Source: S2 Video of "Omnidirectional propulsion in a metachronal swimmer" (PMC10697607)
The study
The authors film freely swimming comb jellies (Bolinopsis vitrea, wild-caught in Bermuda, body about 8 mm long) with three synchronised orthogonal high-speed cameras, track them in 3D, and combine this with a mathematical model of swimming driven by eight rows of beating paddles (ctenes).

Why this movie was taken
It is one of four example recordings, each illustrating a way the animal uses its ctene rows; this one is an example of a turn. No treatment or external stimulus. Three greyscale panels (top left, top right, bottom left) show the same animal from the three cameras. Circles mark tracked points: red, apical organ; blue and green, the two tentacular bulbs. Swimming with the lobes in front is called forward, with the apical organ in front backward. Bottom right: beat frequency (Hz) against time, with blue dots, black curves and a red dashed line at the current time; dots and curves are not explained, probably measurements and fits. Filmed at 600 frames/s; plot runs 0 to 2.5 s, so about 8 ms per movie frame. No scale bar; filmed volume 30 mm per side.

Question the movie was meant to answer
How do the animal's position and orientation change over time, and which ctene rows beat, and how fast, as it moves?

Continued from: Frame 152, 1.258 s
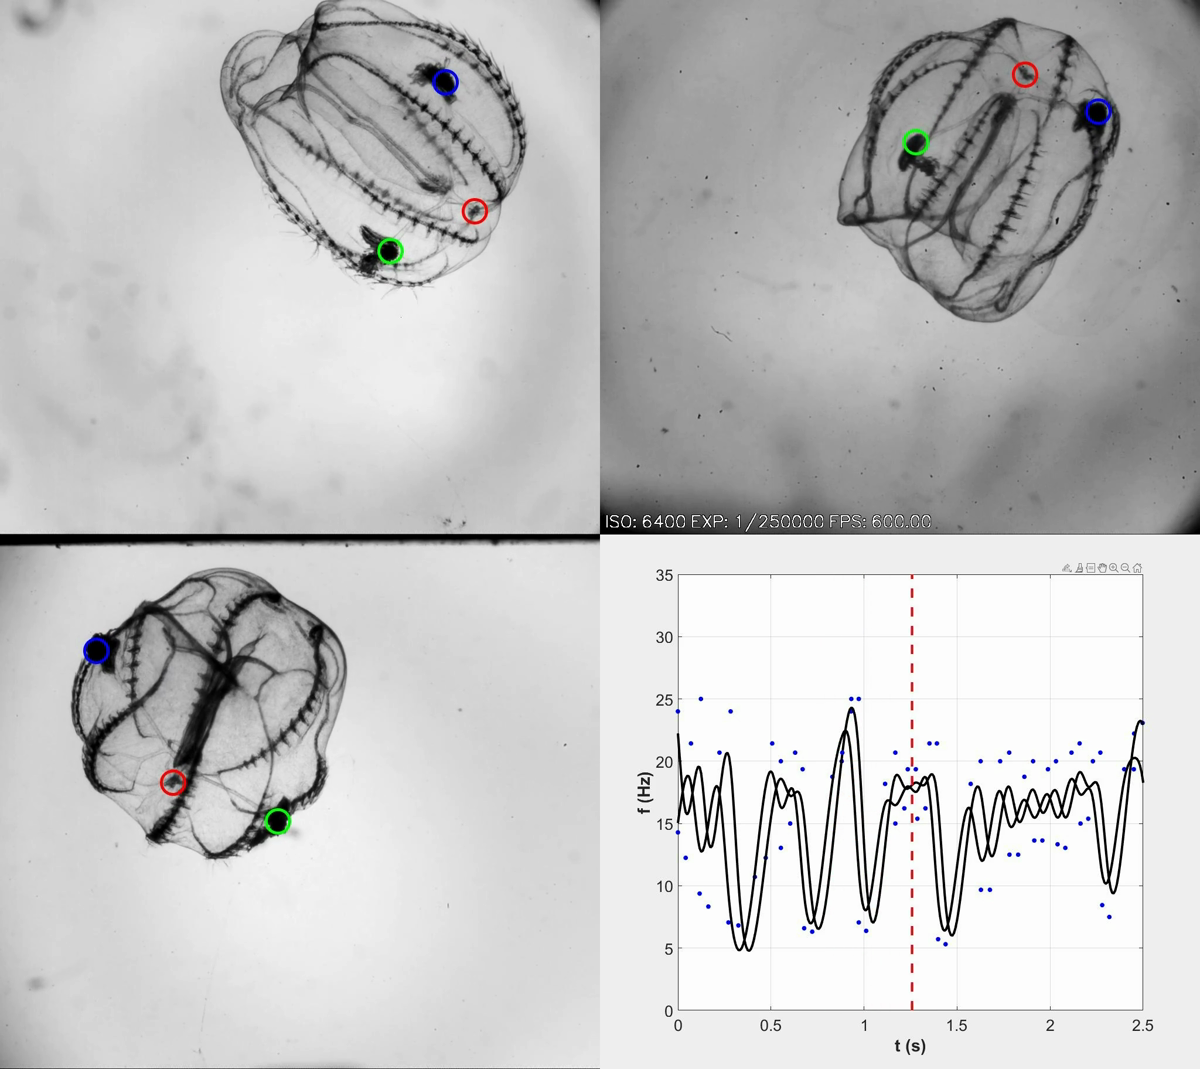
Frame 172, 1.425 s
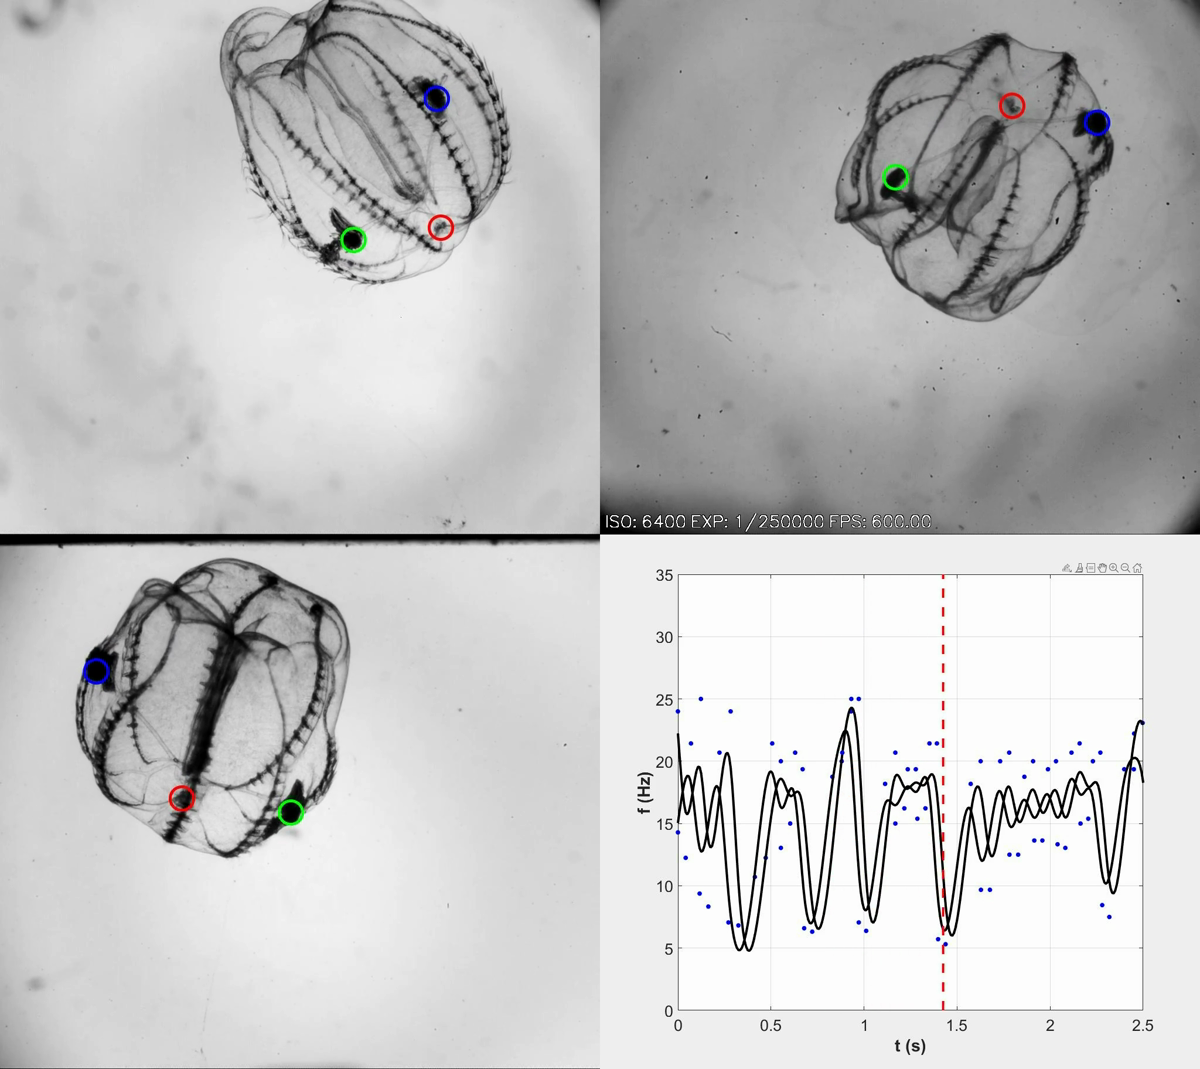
The animal keeps tipping, now among its fastest, just before its fourth pause. The body rotates about 13° in 0.17 s (near 78°/s in three dimensions), after some 0.25 s of uninterrupted beating by the driving pair. That would fit torque building up over a run of strokes, though the rate has wandered by this much before.

Measured points reach about 21 Hz just before the curves plunge. The long beats begin near 1.40 and 1.44 s, right at the end, so this interval cannot test whether slower beating brakes the turn. The pauses have come unevenly, about 0.3–0.4 s apart, which suggests loose intermittent pacing rather than a strict clock.

The green bulb still sweeps orally about twice as far as the blue one moves, and their midpoint drifts orally at its fastest so far, continuing the tight lobes-first arc. The animal has tipped well past end-on in the view that earlier faced its apical end, exposing more flank there. Ctenes keep beating on the rows by the green bulb, while the blue-side profile row lies folded throughout, so the drive is strongly one-sided while the beat runs regularly.

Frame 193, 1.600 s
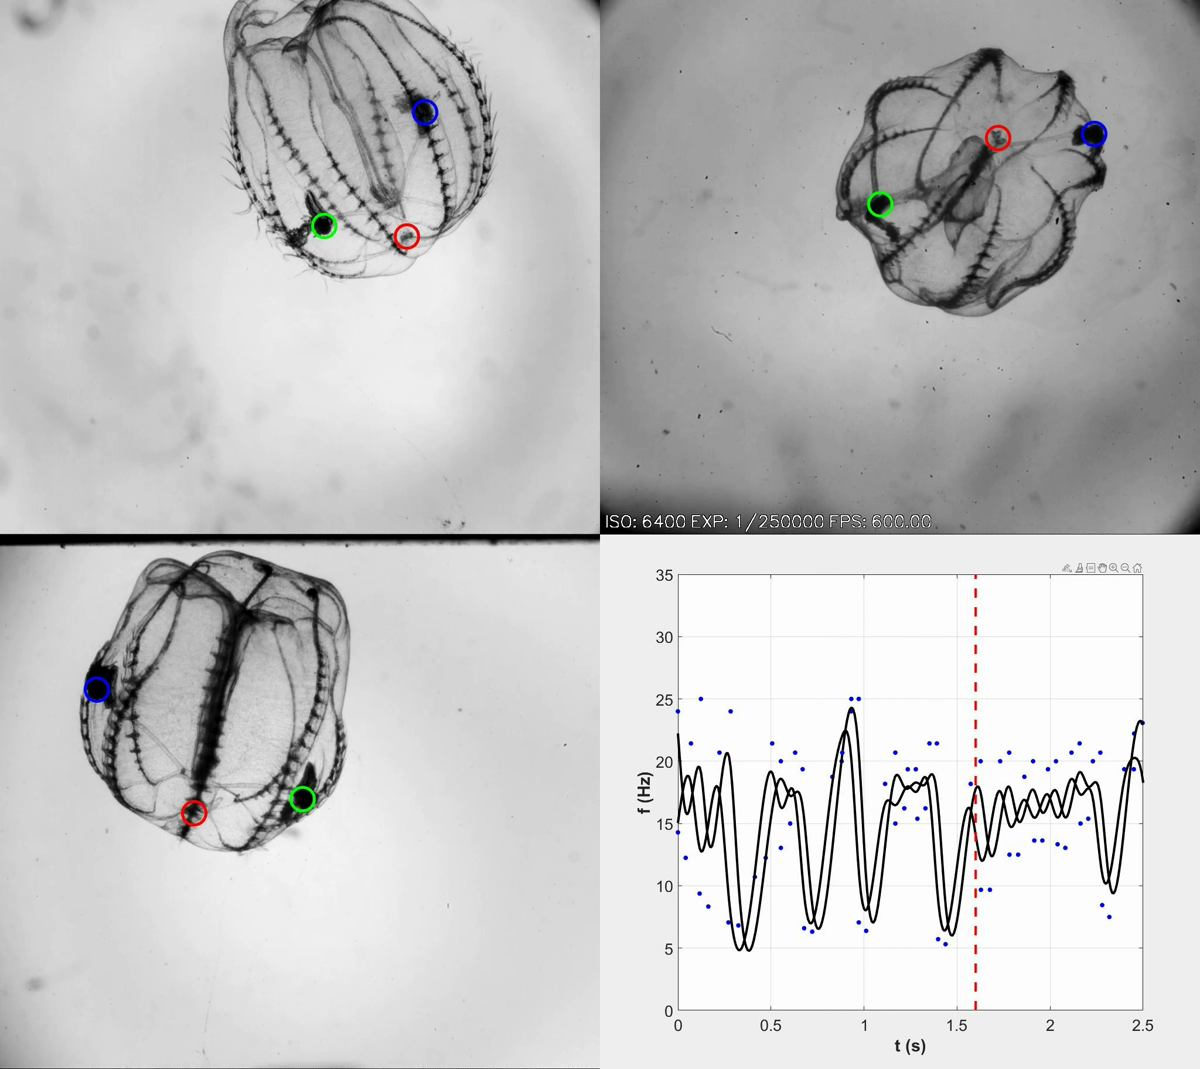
The animal keeps turning through its longest pause, when each plotted series shows one beat of 0.17–0.19 s (5–6 Hz) before returning to about 18 Hz. The body still rotates about 12° (66–75°/s). Within the interval the rate eases, from near 80°/s toward 60°/s, which may be drag acting while the driving pair skips strokes. The turn never stops, again pointing to inertia.

The rotation is shared between planes: the two side views show about 8° and 13°. The bulbs now move almost oppositely along the body in one of them, green orally and blue apically. The view that first saw the flank now looks toward the apical end, and there the apical organ approaches the line joining the bulbs.

As the pair pauses, the row outlining the blue flank fires one clear wave. Ctenes lift near its apical end at about 1.44 s and the wave is still running orally when the interval ends; nearby rows lift too. This is the fourth long beat accompanied by isolated strokes on rows that otherwise rest. Those strokes come from the side opposing the turn, so they are unlikely to be what sustains it.

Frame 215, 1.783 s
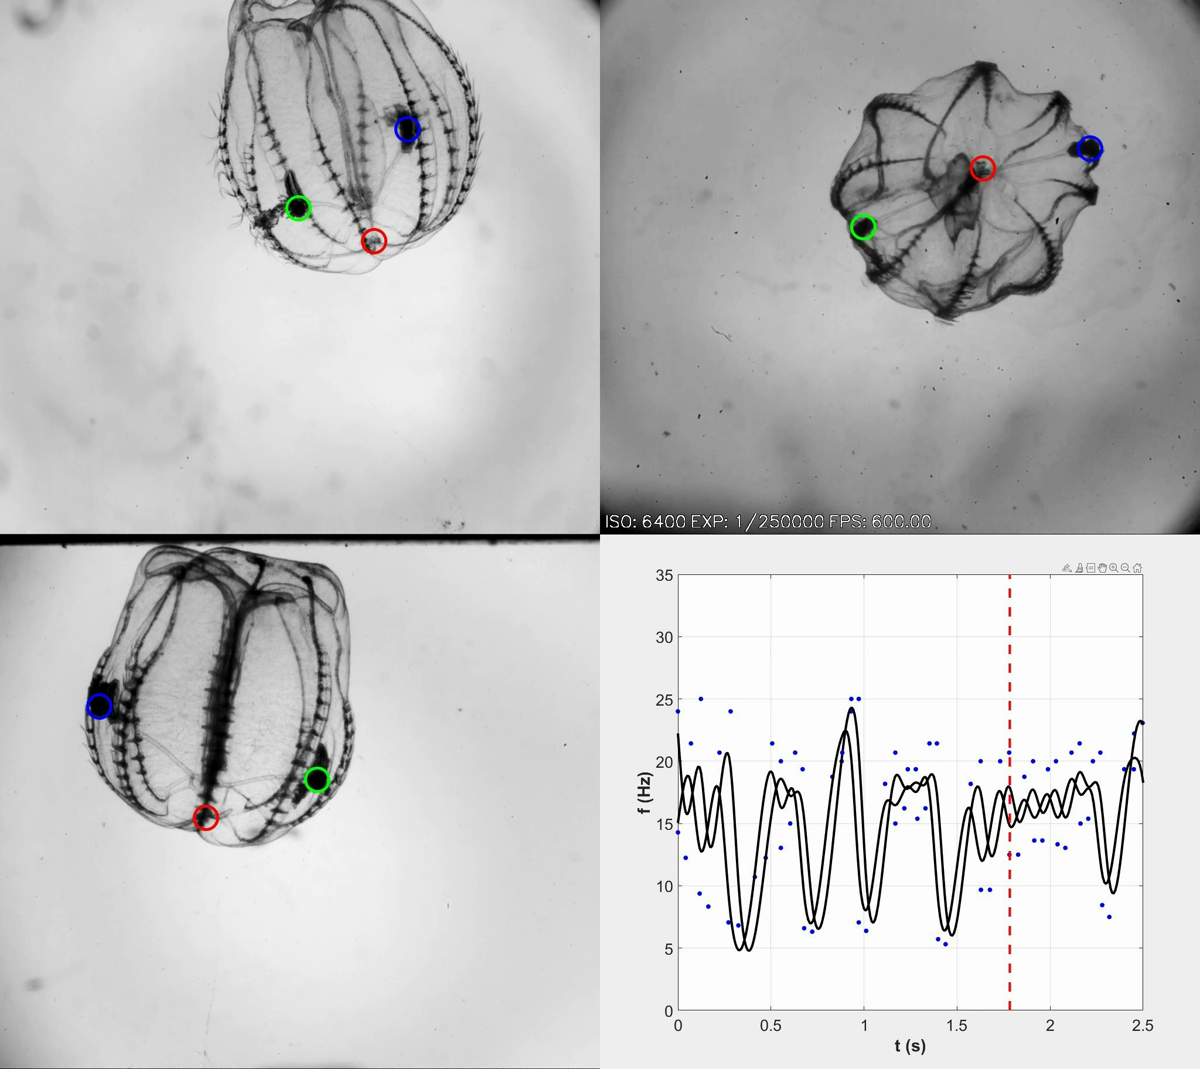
The animal keeps turning, but more slowly: the body rotates about 10° (50–57°/s), the slowest interval so far. This follows its longest pause, so the turn may have lost some speed while strokes were missing, but rates this close cannot prove it.

The beat itself is back. The curves settle at roughly 15–18 Hz after a dip to 12–13 Hz, but they hide a pattern: each series alternates a short beat of about 0.05 s with a long one of 0.08–0.10 s. The driving rows therefore beat in doublets, seen as paired waves running orally beside the green bulb.

In the near end-on view the apical organ approaches the midpoint between the bulbs, whose line turns only about 1°. The bulbs move almost oppositely along the body, but their midpoint slides sideways with the apical organ, while the oral end shifts less. The pivot therefore now lies in the oral half, whereas early in the turn it lay off toward the blue side.

The single wave on the blue-flank row reaches its oral end by about 1.65 s. That row then returns to rest, its ctenes slightly raised but not beating, leaving the pair beside the green bulb as the clear drivers.

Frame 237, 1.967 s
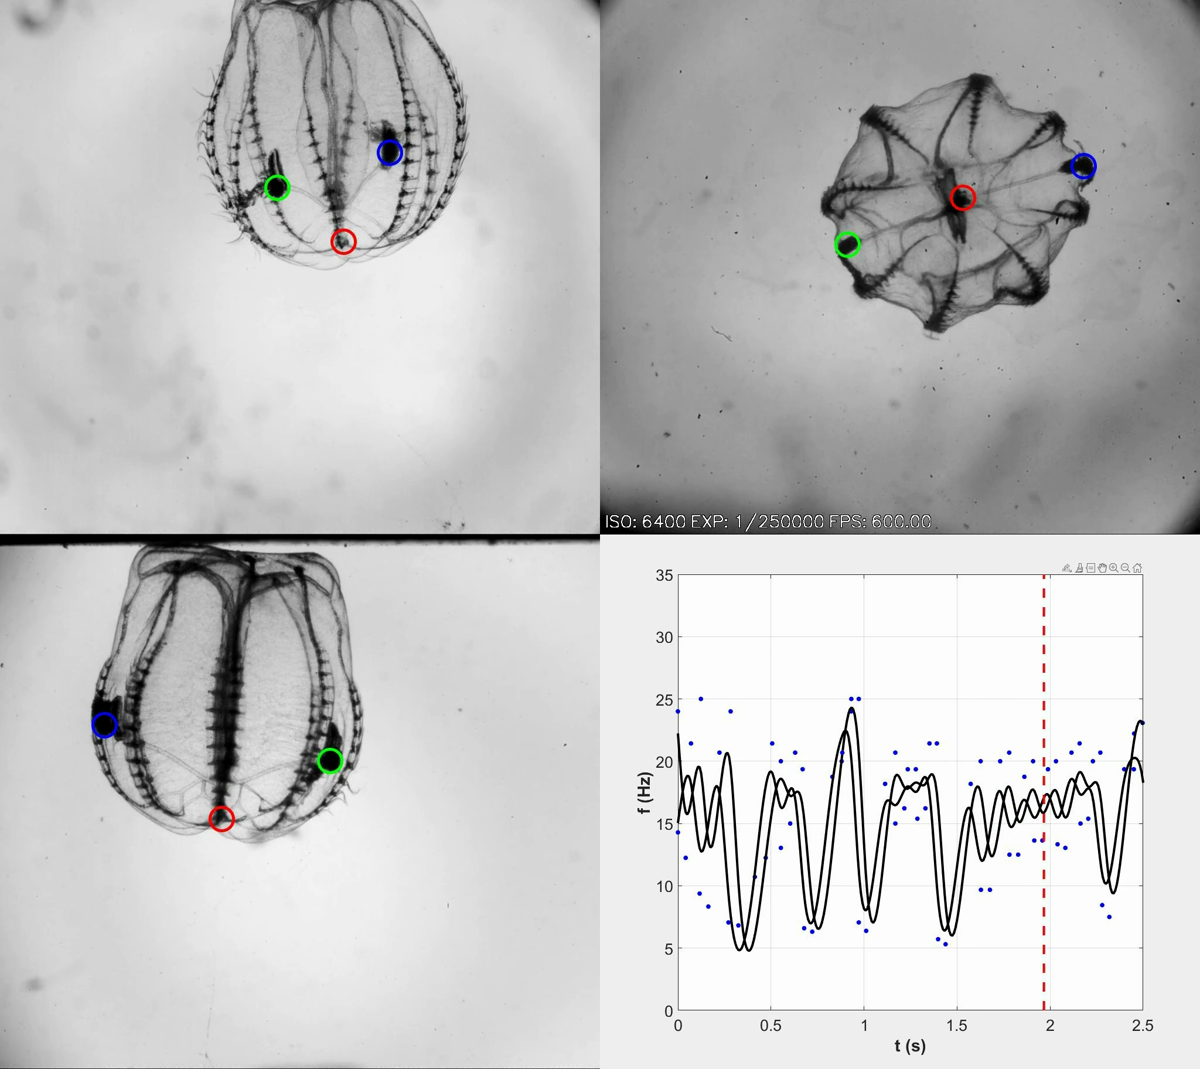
The animal keeps turning (about 11°, 56–60°/s) on a beat that is patterned rather than even. The curves look steady near 15–17.5 Hz, but successive beats in each series alternate between about 0.05 and 0.075 s. The near end-on view shows the result directly: ctenes beyond the green bulb flick out in pairs, one pair about every 0.12 s. Doublets of strokes sustain the turn as well as longer runs do.

In that view the apical organ comes almost onto the line and midpoint between the bulbs, with the rows radiating around it. Only two adjacent rows of one quadrant, both on the same side of the green bulb, beat repeatedly; the others hold their ctenes folded. This is the clearest sight of which rows drive the turn. The bulb line there turns about 1°, and spin about the long axis stays slow, near 15°/s.

The apical end slides sideways while the oral end barely shifts, so the pivot lies in the oral half. The lobes-first advance has nearly stopped, and in one side view the oral end now meets the dark edge above it, perhaps the water surface or chamber limit. Contact there could be holding the oral end in place, as well as the balance of thrust.

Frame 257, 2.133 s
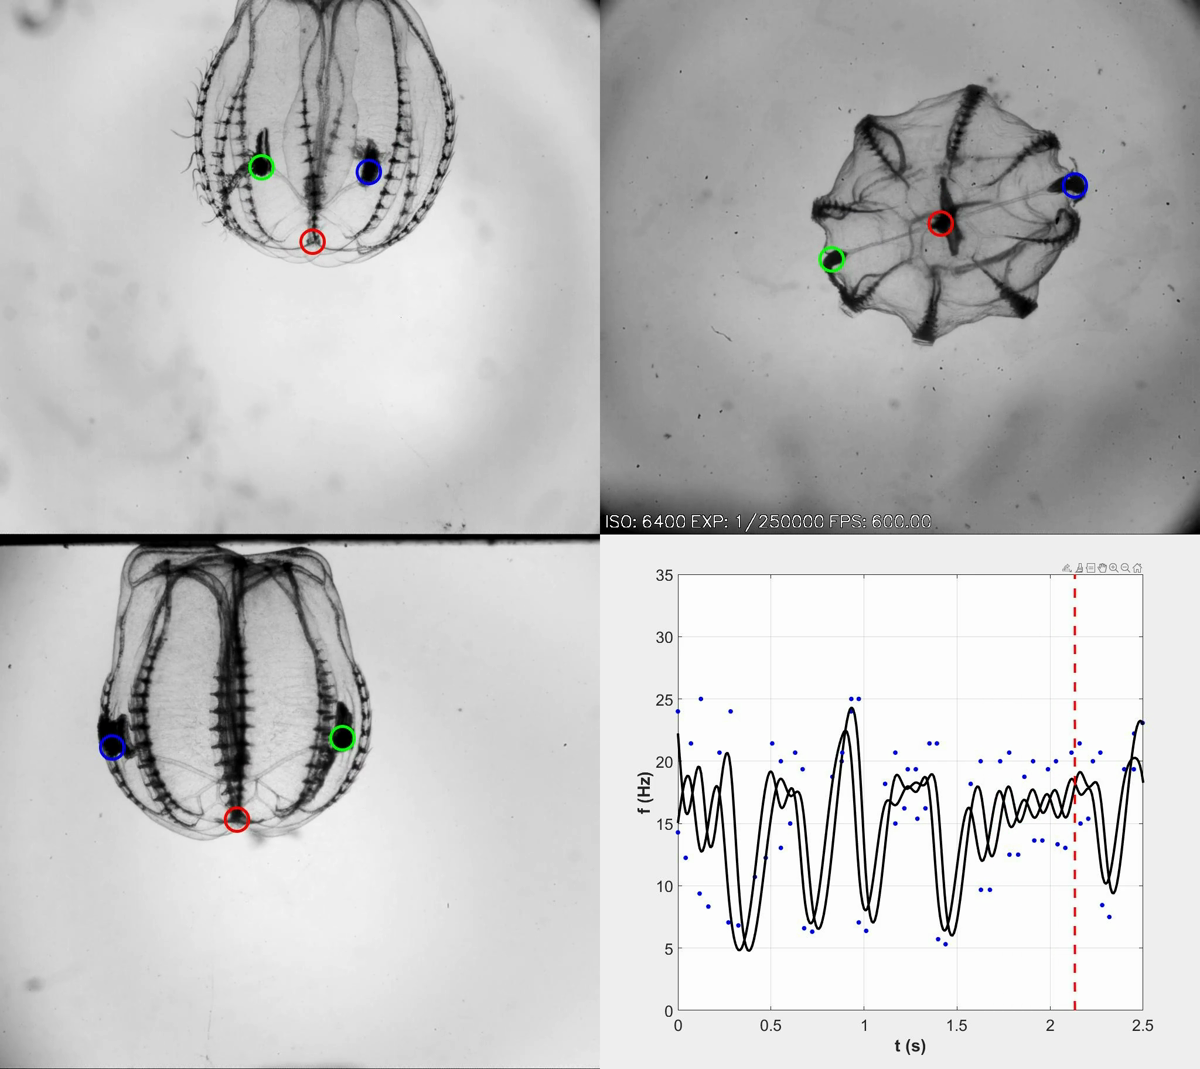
The animal keeps turning at about its established rate while its driving rows go on beating in doublets. The curves rise only from 16–17 Hz to 18–19 Hz, but points alternate between about 13–15 and 20–21 Hz. Combining the axis swings in the two side views (about 10° and 4°) gives roughly 11° of tip, or 60–67°/s. The bulb line rotates differently, about 11° in one side view and nearly 20° in the other, where it is strongly foreshortened.

The green bulb moves orally and the blue one apically until they are almost level. The apical organ slides sideways about twice as far as the bulb midpoint in one side view, again placing the pivot toward the oral half, and lobes-first advance has ceased. In the end-on view the apical organ moves past the midpoint toward the green bulb, while the bulb line turns under 2°, so spin stays small.

In that view the two driving rows flick repeatedly beyond the green bulb. A row on the bulb's other side lifts once around 1.98–2.06 s and folds again, this time without a deep lull. Isolated strokes are therefore not confined to the pauses. The blue flank stays folded, so drive still comes from one quadrant.

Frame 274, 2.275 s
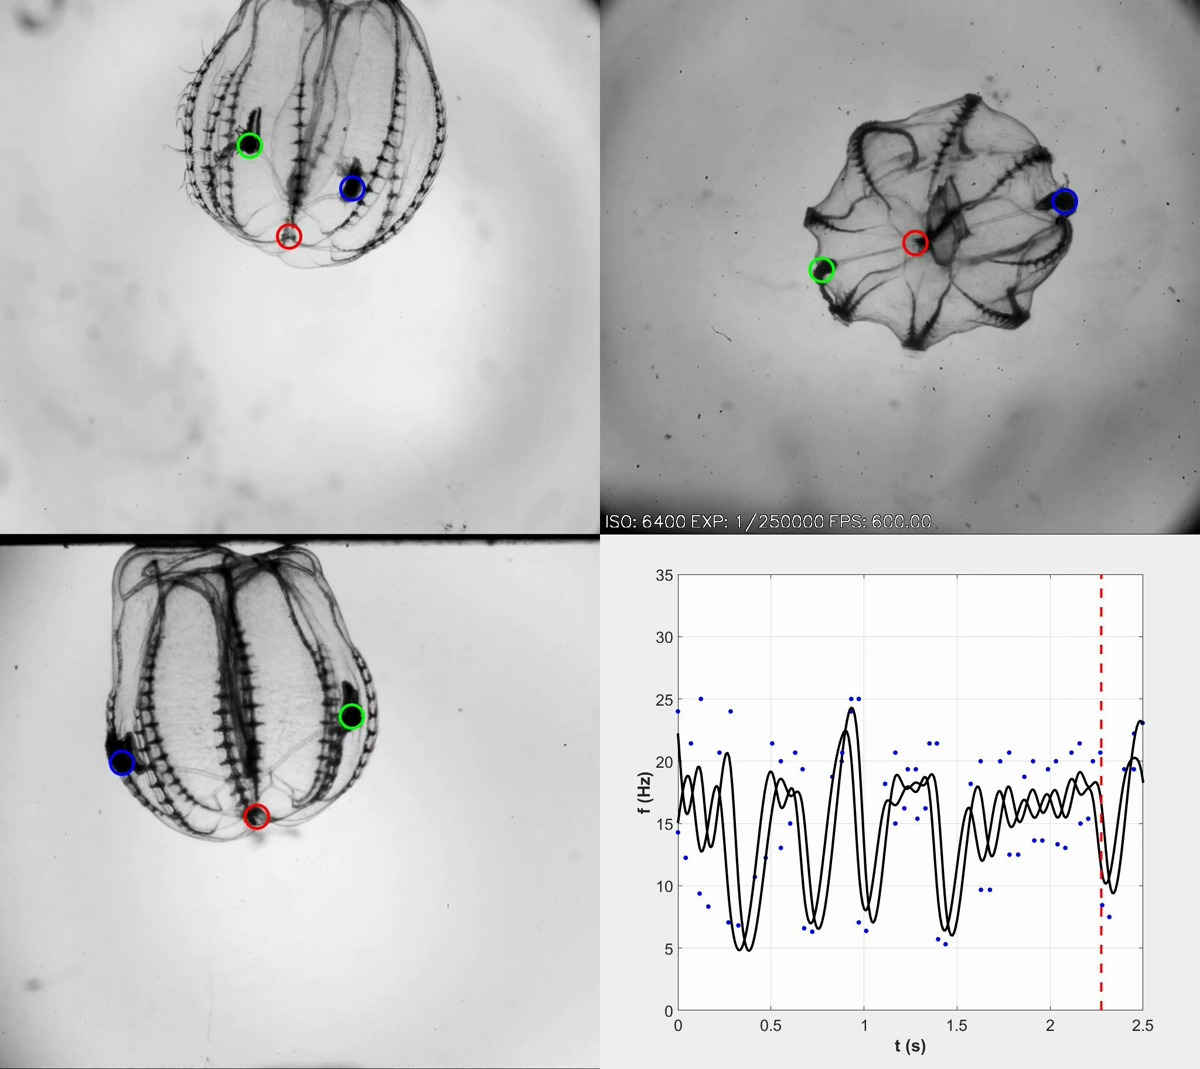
The animal carries its turn past the point where the bulbs were level, still with no sign of braking. Combining the axis swings in the two side views (about 7° and 8°) gives roughly 10° of tip in 0.14 s (70–79°/s), if anything faster than the previous interval. The green bulb keeps moving orally and the blue one apically, and the tip now lies closer to the plane of the two bulbs than it did early in the turn. The apical organ swings toward the green side while the visible oral end shifts less, again placing the pivot toward the oral half. In the end-on view the bulb line turns only about 1°, and spin stays slow.

The curves hold near 18–19 Hz, then begin another fall just before the interval ends. The long beats themselves start only as it closes, too late to test their effect. They come some 0.85 s after the fourth deep lull, so the earlier 0.3–0.4 s spacing does not hold, and pacing looks irregular.

The driving rows on the green flank keep sending waves orally while the opposite profile row stays folded. Drive from that one quadrant turns the oral end toward the blue side.

